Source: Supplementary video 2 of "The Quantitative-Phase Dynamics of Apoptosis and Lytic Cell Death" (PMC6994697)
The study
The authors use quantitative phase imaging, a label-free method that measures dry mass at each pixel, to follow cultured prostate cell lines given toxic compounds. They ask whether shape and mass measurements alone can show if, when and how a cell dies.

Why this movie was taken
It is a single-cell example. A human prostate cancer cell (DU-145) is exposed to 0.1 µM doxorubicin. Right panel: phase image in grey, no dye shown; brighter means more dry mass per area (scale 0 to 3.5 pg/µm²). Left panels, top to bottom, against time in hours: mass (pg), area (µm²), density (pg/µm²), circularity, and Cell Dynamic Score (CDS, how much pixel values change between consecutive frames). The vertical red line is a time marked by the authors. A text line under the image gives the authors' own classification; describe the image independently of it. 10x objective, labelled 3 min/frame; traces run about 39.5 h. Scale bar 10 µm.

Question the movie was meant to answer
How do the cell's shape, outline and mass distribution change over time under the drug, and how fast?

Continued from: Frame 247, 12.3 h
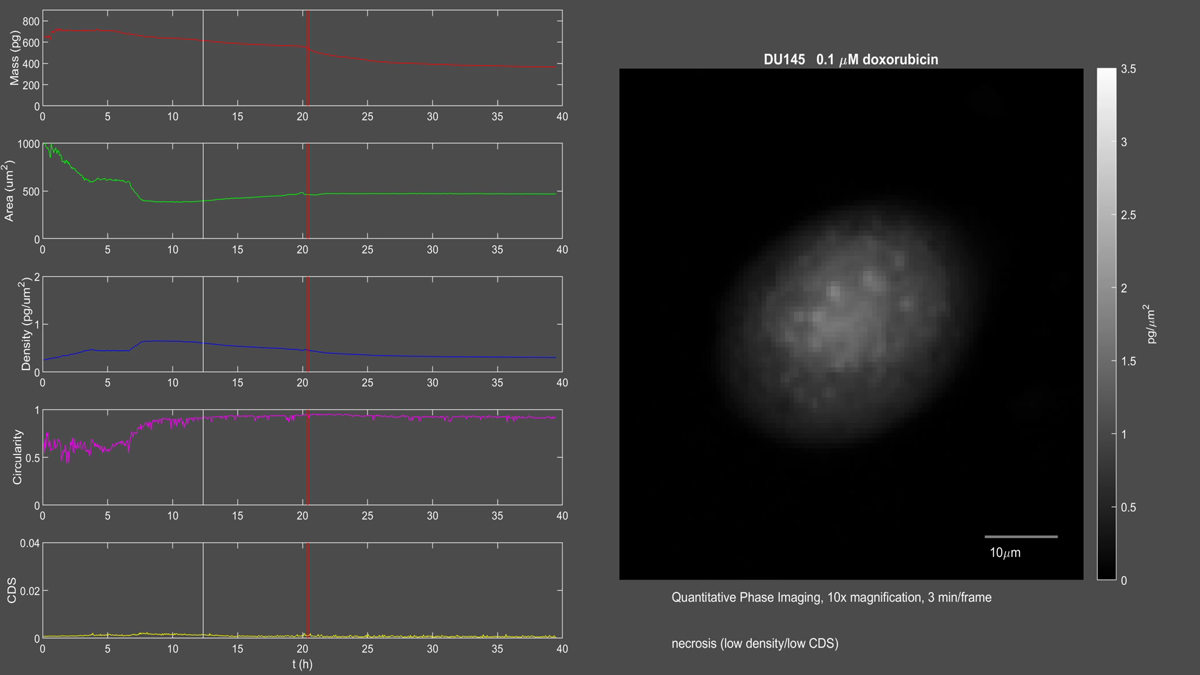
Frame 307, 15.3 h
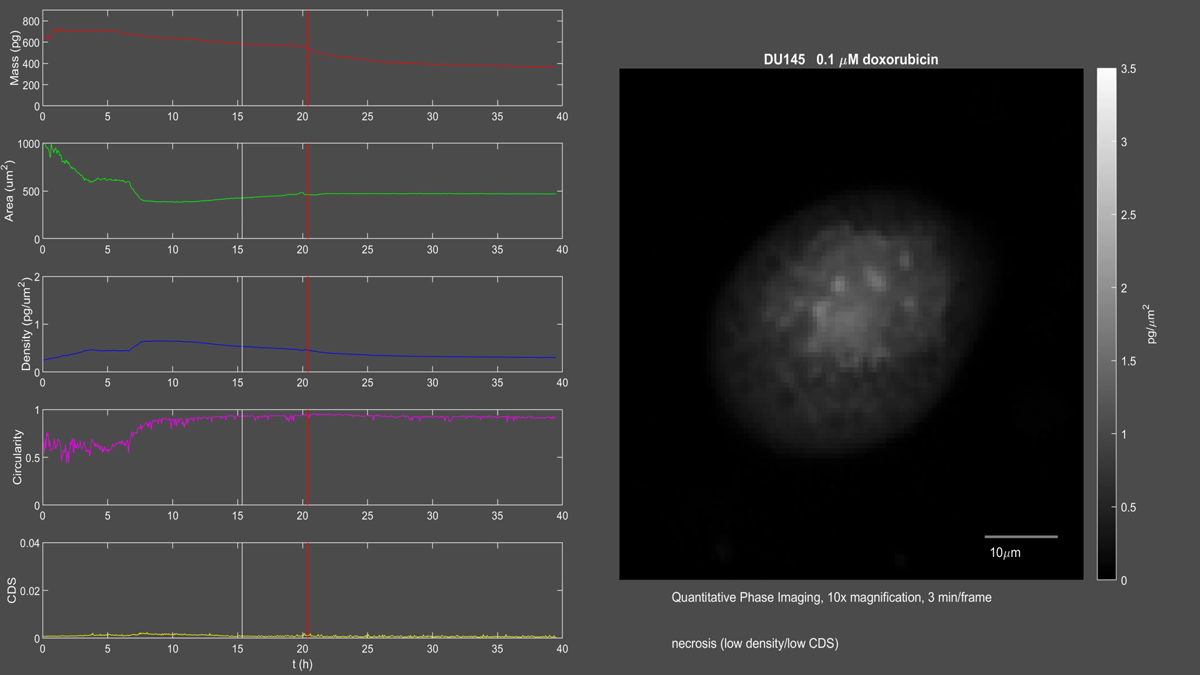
The cell is slowly swelling while its outer cytoplasm becomes more dilute, probably because it is losing control of ions and water and the weakened cortex no longer holds it compact. Its rounded margin expands evenly, with plotted area rising from about 400 to 430 µm² while mass slips from just under 620 to about 590 pg. Loss of material alone would not widen the cell, so water entry with slow leakage fits best, although passive flattening could contribute.

The thinning is uneven. From about 13.3 h the outer zone grows paler and mottled with low-mass pockets, perhaps swollen mitochondria, ER or vacuoles, while an off-centre, ragged core keeps more mass and stands out more sharply. One rounded pocket at the core's edge is clearest around 13.8–14.3 h, then becomes less distinct. Over the same time the outer cytoplasm comes nearly to rest: by about 14 h its granules and pockets barely change over half an hour, so driven transport has probably all but stopped. The core's compact spots keep their arrangement, consistent with nucleoli or immobile dense organelles.

CDS stays very low, with no blebs or abrupt mass loss, so gradual oncosis-like decline becomes more plausible, but the membrane has not visibly ruptured.

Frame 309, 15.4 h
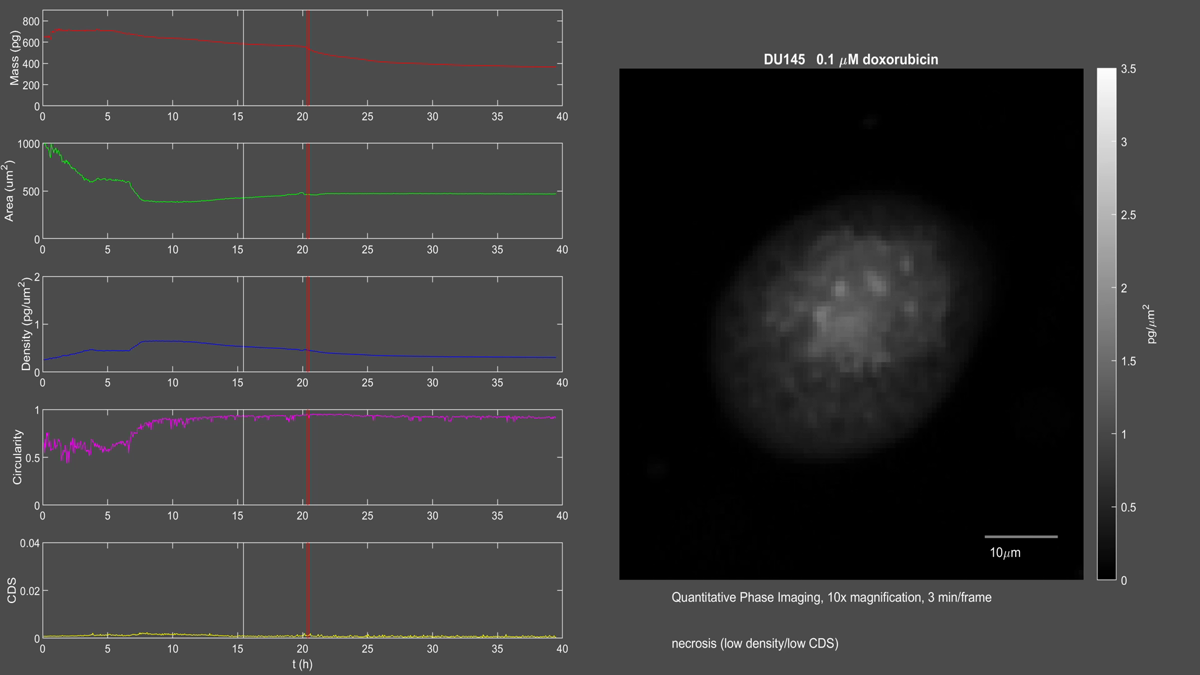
The cell does not visibly change over these few minutes, so its swelling and thinning are too slow to show between neighbouring frames. The compact spots in the core, the ragged core edge and the low-mass pockets in the outer zone all keep their arrangement, and the whole pattern shifts very slightly together, more likely drift than movement by the cell. Around 5 h, by contrast, peripheral granules shifted or faded within minutes. Their stillness now fits a cytoplasm where motor-driven transport has largely stopped, probably because ATP is running low or the cytoskeleton is failing, although fine movements would be missed at this magnification.

Area stays near 430 µm², mass just under 600 pg and CDS close to zero. There is no sudden rupture here, and stillness alone cannot show whether the membrane is still intact or the cell already dead.

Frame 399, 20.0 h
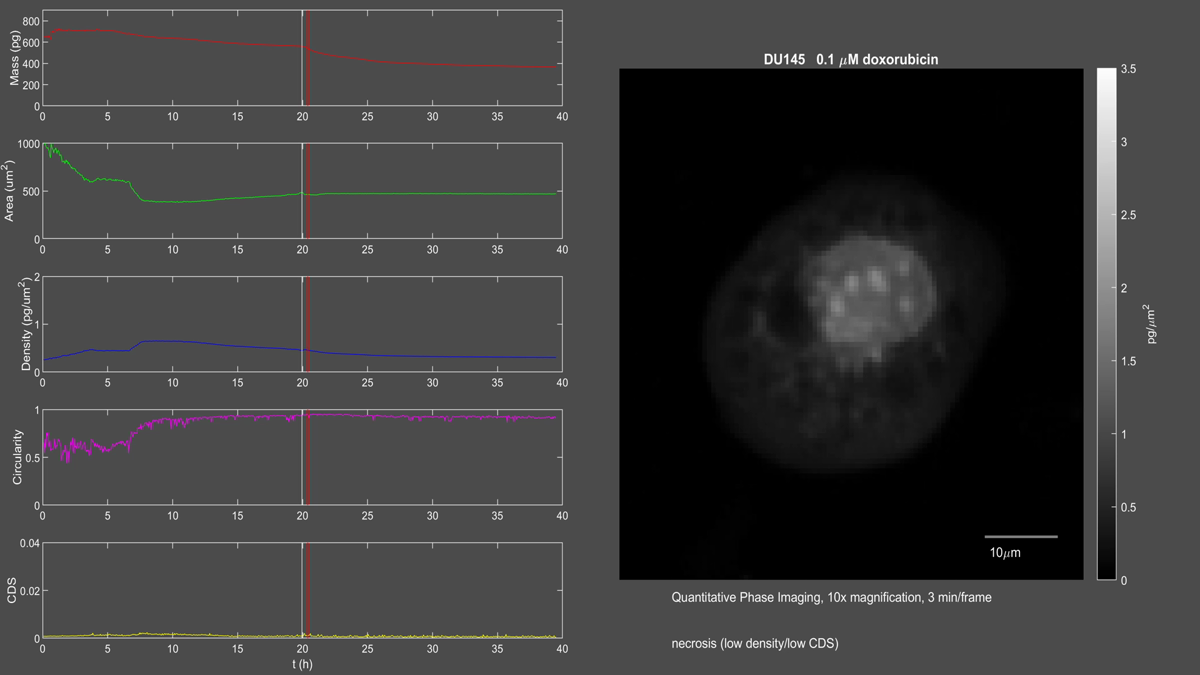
The cell's cytoplasm keeps swelling and thinning while its nucleus contracts, a pattern that fits necrotic decline with some nuclear condensation. Plotted area rises from about 430 to 480 µm² as mass slips from about 590 to 560 pg, so water entry with slow leakage still fits best.

From about 16.9 h the nucleus gains a smooth, sharp border on one side as the cytoplasm around it pales. The compact spots lie inside that border, which strengthens their reading as nucleoli. They keep their order but draw closer together, by about 7% up to 17 h, only slightly until 19.5 h, and then by another 8% in the last half hour. In that same half hour the bordered nucleus loses roughly a tenth of its area and its mass per area rises slightly, so it is contracting rather than merely being unmasked. A low-mass pocket beside it deepens and widens, probably a vacuole or a swollen organelle, while ragged material still clings to another side.

The same last 45 min bring the clearest paling and outward spread of the cytoplasm. Swelling outside and contraction inside together suggest that osmotic balance is failing fast, perhaps with water or protein leaving the nucleus. CDS stays near zero, and no apoptotic bodies form.

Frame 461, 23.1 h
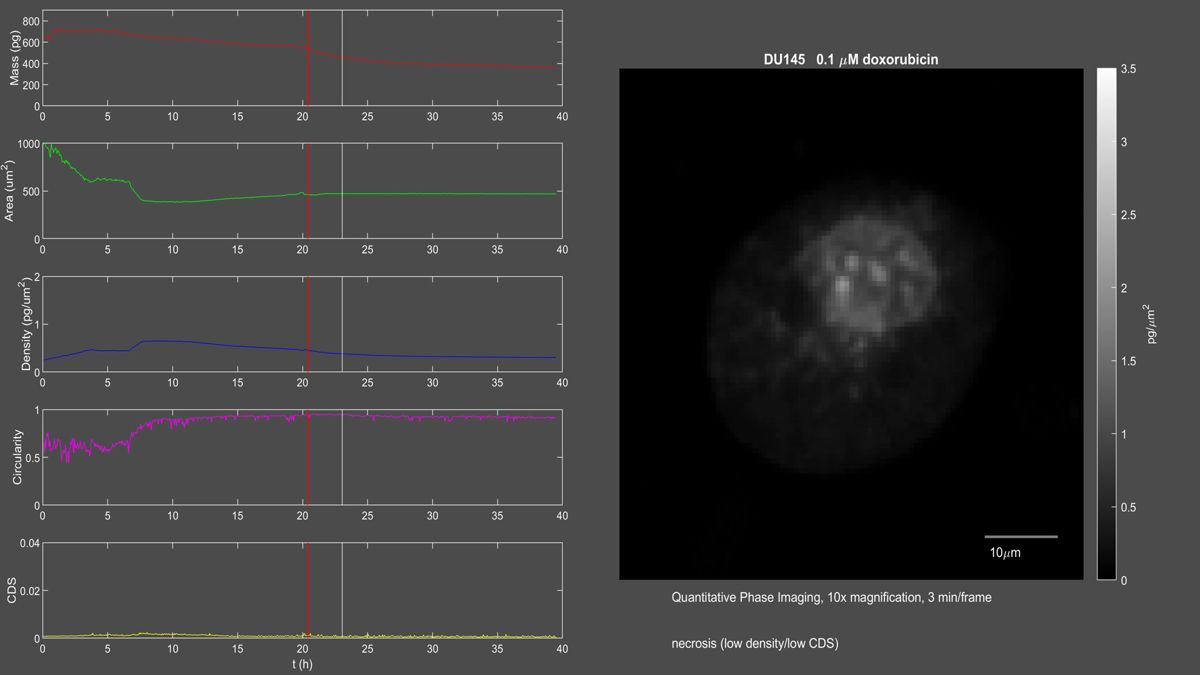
The cell membrane fails at about 20–20.4 h, in steps. The nucleus first finishes contracting, its nucleoli closing up until about 20.2 h. Between 20.0 and 20.1 h the outline steps inward by 4–5% without losing mass, while the pale pockets of the outer cytoplasm partly fill in, as if the swollen cell and its compartments lose the pressure that held them open. Only then does mass fall, by about 50 pg in the next hour against some 6 pg/h before, then by 20–25 pg/h, to about 460 pg. The authors mark membrane rupture at 20.4 h.

This order suggests that ions and water equilibrate first and macromolecules escape minutes later. An intact cell swells because trapped macromolecules draw in water; once they can leave, that pull collapses, and area settles near 475 µm² on the plotted scale.

The nucleus and cytoplasm rearrange most by about 21 h. After that the structures stay in place and only fade, as expected if soluble protein diffuses out and leaves an insoluble scaffold, with granular strands near the nucleus. The nucleus stops shrinking but loses mass, so its contraction was brief rather than progressive pyknosis. Nucleoplasm thins, so the probable nucleoli and perhaps chromatin clumps stand out. CDS stays near zero, without bursting or apoptotic bodies.

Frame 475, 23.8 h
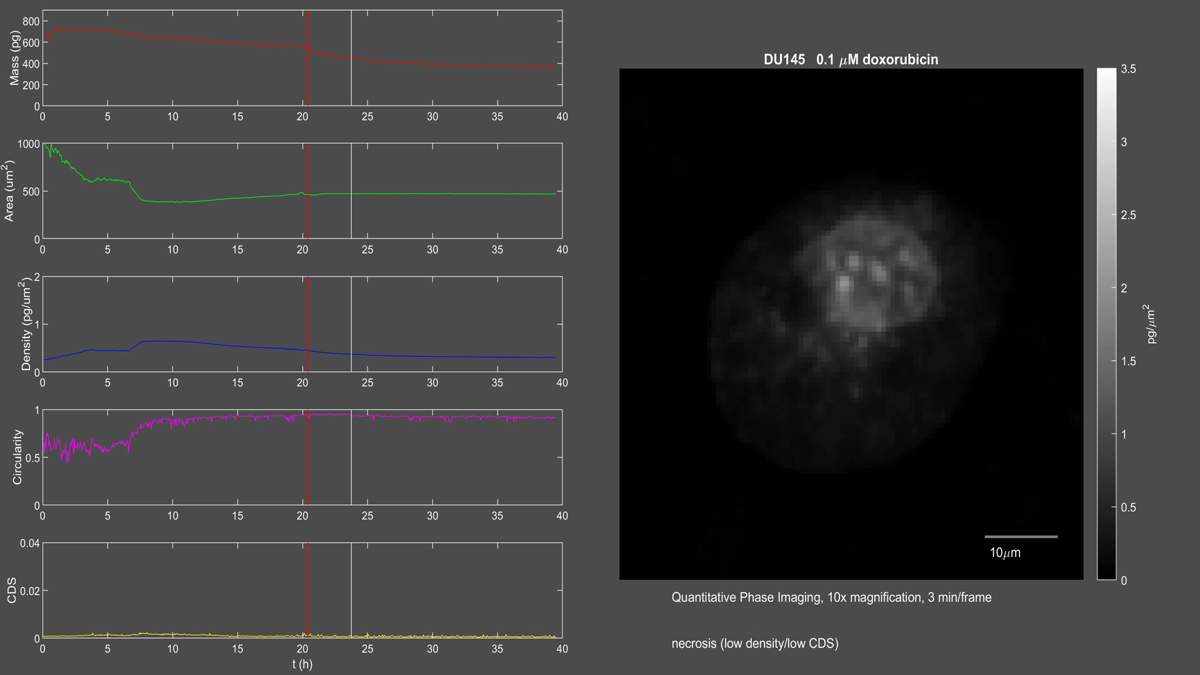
The dead or dying cell keeps losing soluble material while its remaining framework stays in place. Mass eases down by about 10 pg, to roughly 450 pg, with plotted area fixed near 475 µm², so the fall reflects thinner contents rather than a shrinking outline. The outer cytoplasm pales very slightly. The nucleus keeps its border, and its compact spots and the granular strands beside it hold their arrangement, probably because they belong to insoluble or tightly bound structures.

The slowness is informative. A free protein can diffuse across a cell this size in seconds to minutes, so a leak lasting hours must be limited by something else, perhaps small membrane openings or the gradual release of proteins from organelles and complexes as they break down. My earlier picture of simple diffusion therefore needs that added step. CDS stays near zero, and neither the nucleus nor the cell fragments.

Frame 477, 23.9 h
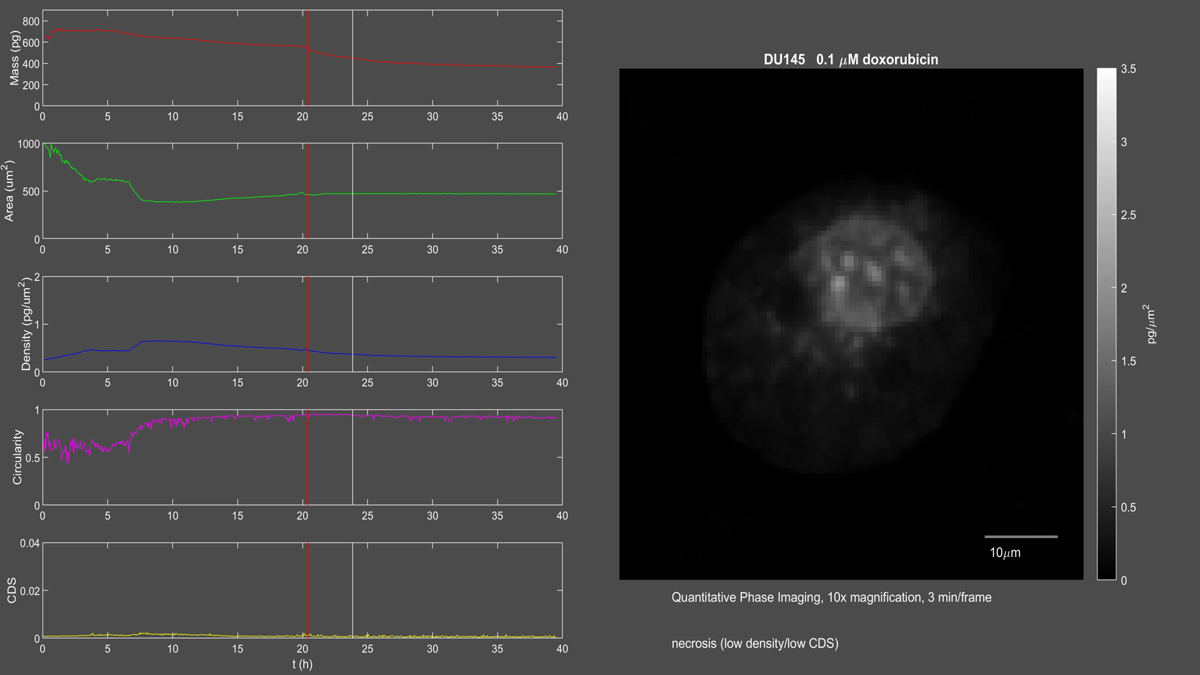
The cell shows no biological change over these few minutes. Its outline, nucleus, probable nucleoli and perinuclear strands all shift together by somewhat under 1 µm, keeping their spacing. With no fixed landmark in view, this could be stage drift or passive movement of a loosely attached cell body, but it isn't crawling, because no edge advances or retracts.

The shared shift does suggest that the nucleus is still held in place by the remaining framework, probably insoluble cytoskeleton and membranes, rather than floating freely inside the leaking cell, though a smooth drift alone would not test that linkage. Mass stays near 450 pg and plotted area near 475 µm², so any continuing leak is too slow to resolve here. This fits the gradual release described earlier, and does not help decide whether membrane openings or slow breakdown of the contents sets its pace.

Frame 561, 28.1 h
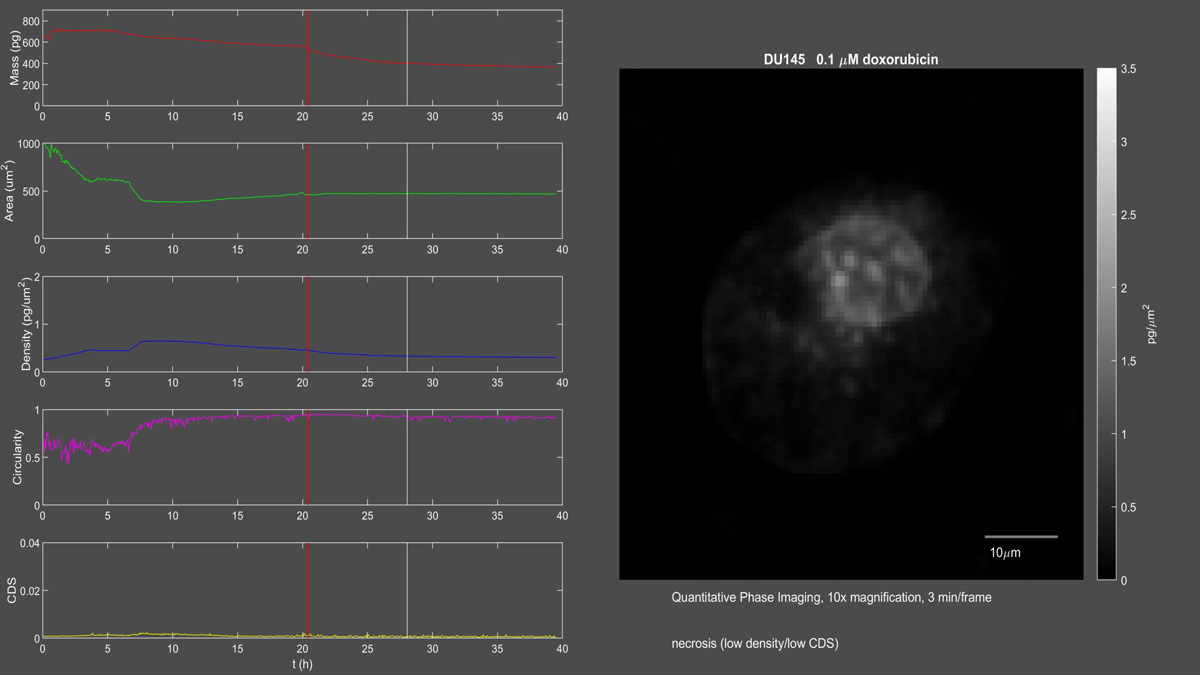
The dead cell is running out of material it can release, leaving a thin shell around a nucleus that keeps much of its mass. Mass falls from about 450 to just over 400 pg, but the loss slows to roughly 11 pg/h, about a third of the average over the 3 h after the membrane failed. That deceleration fits a shrinking soluble pool, though it cannot tell membrane openings from slow breakdown as the limiting step.

The outer cytoplasm pales mostly before about 26 h, then barely changes. As it empties, a faint rim emerges along part of the edge, probably cortex and membrane remnants seen edge-on. Plotted area stays near 475 µm², so a leaky cell is keeping its outline, presumably through cross-linked or substrate-attached material rather than osmotic pressure.

The nuclear border and internal clumps stand out more as the nucleoplasm thins, consistent with retained lamina, chromatin and nucleoli. The nucleus neither fragments nor dissolves, and CDS stays near zero.

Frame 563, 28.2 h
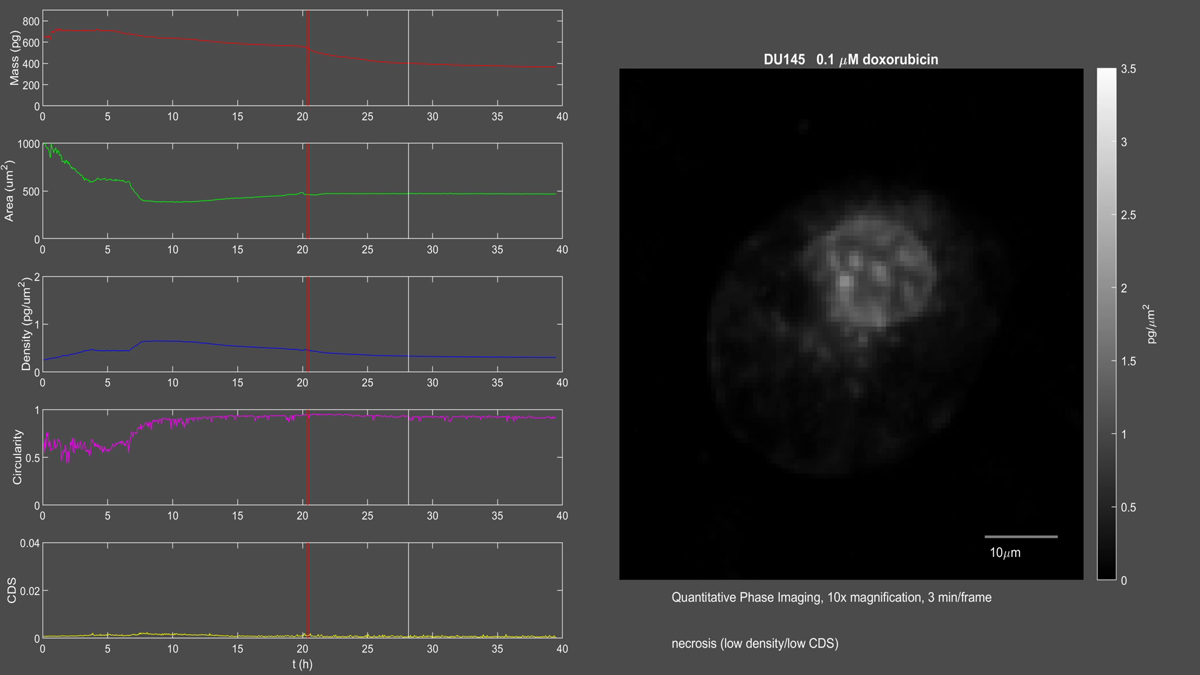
The dead cell shows no biological change over these few minutes. The nucleus, its internal clumps, the perinuclear strands and the faint outer rim all shift together by somewhat under 1 µm, keeping their shapes and spacing. As at 23.9 h, this is most likely stage drift or passive movement of the whole remnant, since no part of the edge advances or withdraws relative to the nucleus.

Mass stays just over 400 pg and plotted area near 475 µm², so any remaining leak is too slow to see here. The unchanged nuclear pattern fits chromatin, lamina and nucleoli acting as a stable, insoluble residue, with no sign of dissolution on this timescale. A faint speck becomes visible well away from the cell, but nothing is seen leaving the edge, so it is more likely drifting debris than a fragment shed by this cell.

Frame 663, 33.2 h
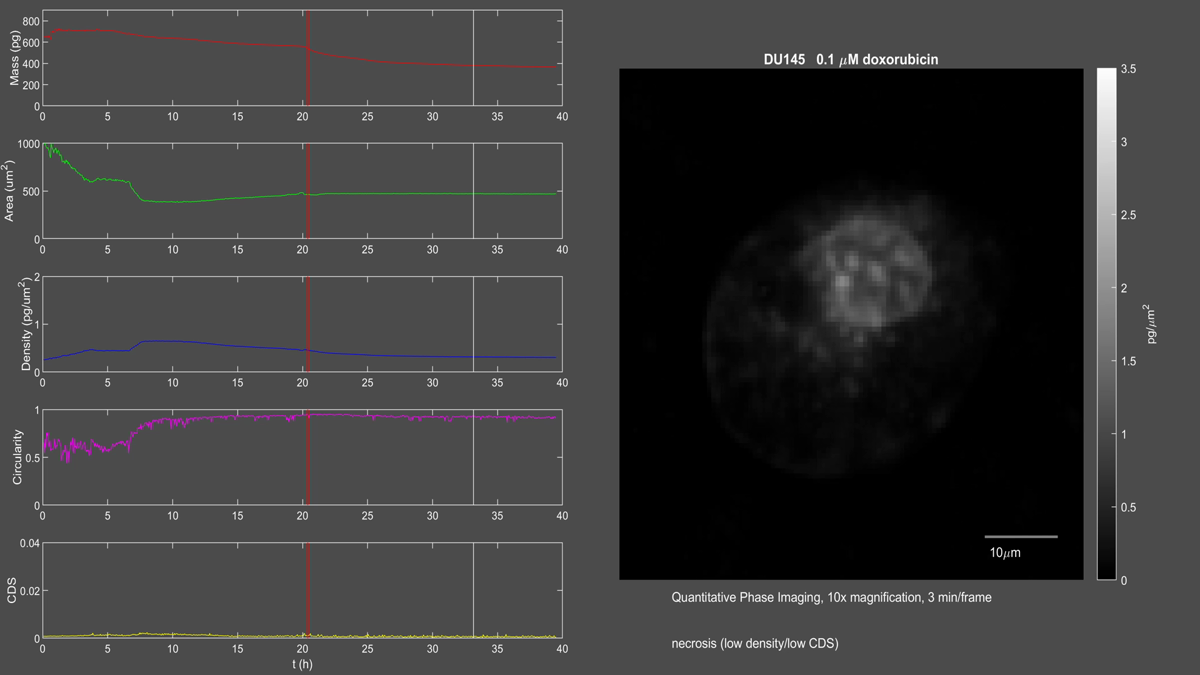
The dead cell has nearly reached the end of its leak, and what remains is mostly material that cannot dissolve or escape. Over 5 h mass slips only from just over 400 to roughly 380 pg, about 5 pg/h and less than half the pace before 28 h. This continued slowing fits a releasable pool that is almost used up, although background error could account for part of so small a fall.

The nucleus keeps its border, and its internal clumps hold their shape and order, with at most slight fading. About 13 h after the membrane failed, there is no sign of karyolysis, the nuclear dissolution that nucleases and proteases cause in other necrotic cells. Those enzymes are probably scarce or slow here, leaving chromatin bound within the lamina.

The perinuclear strands and faint rim also persist, and plotted area stays near 475 µm². The remnant only jitters as a whole, and the isolated specks outside it come and go, supporting drifting debris rather than shed fragments.

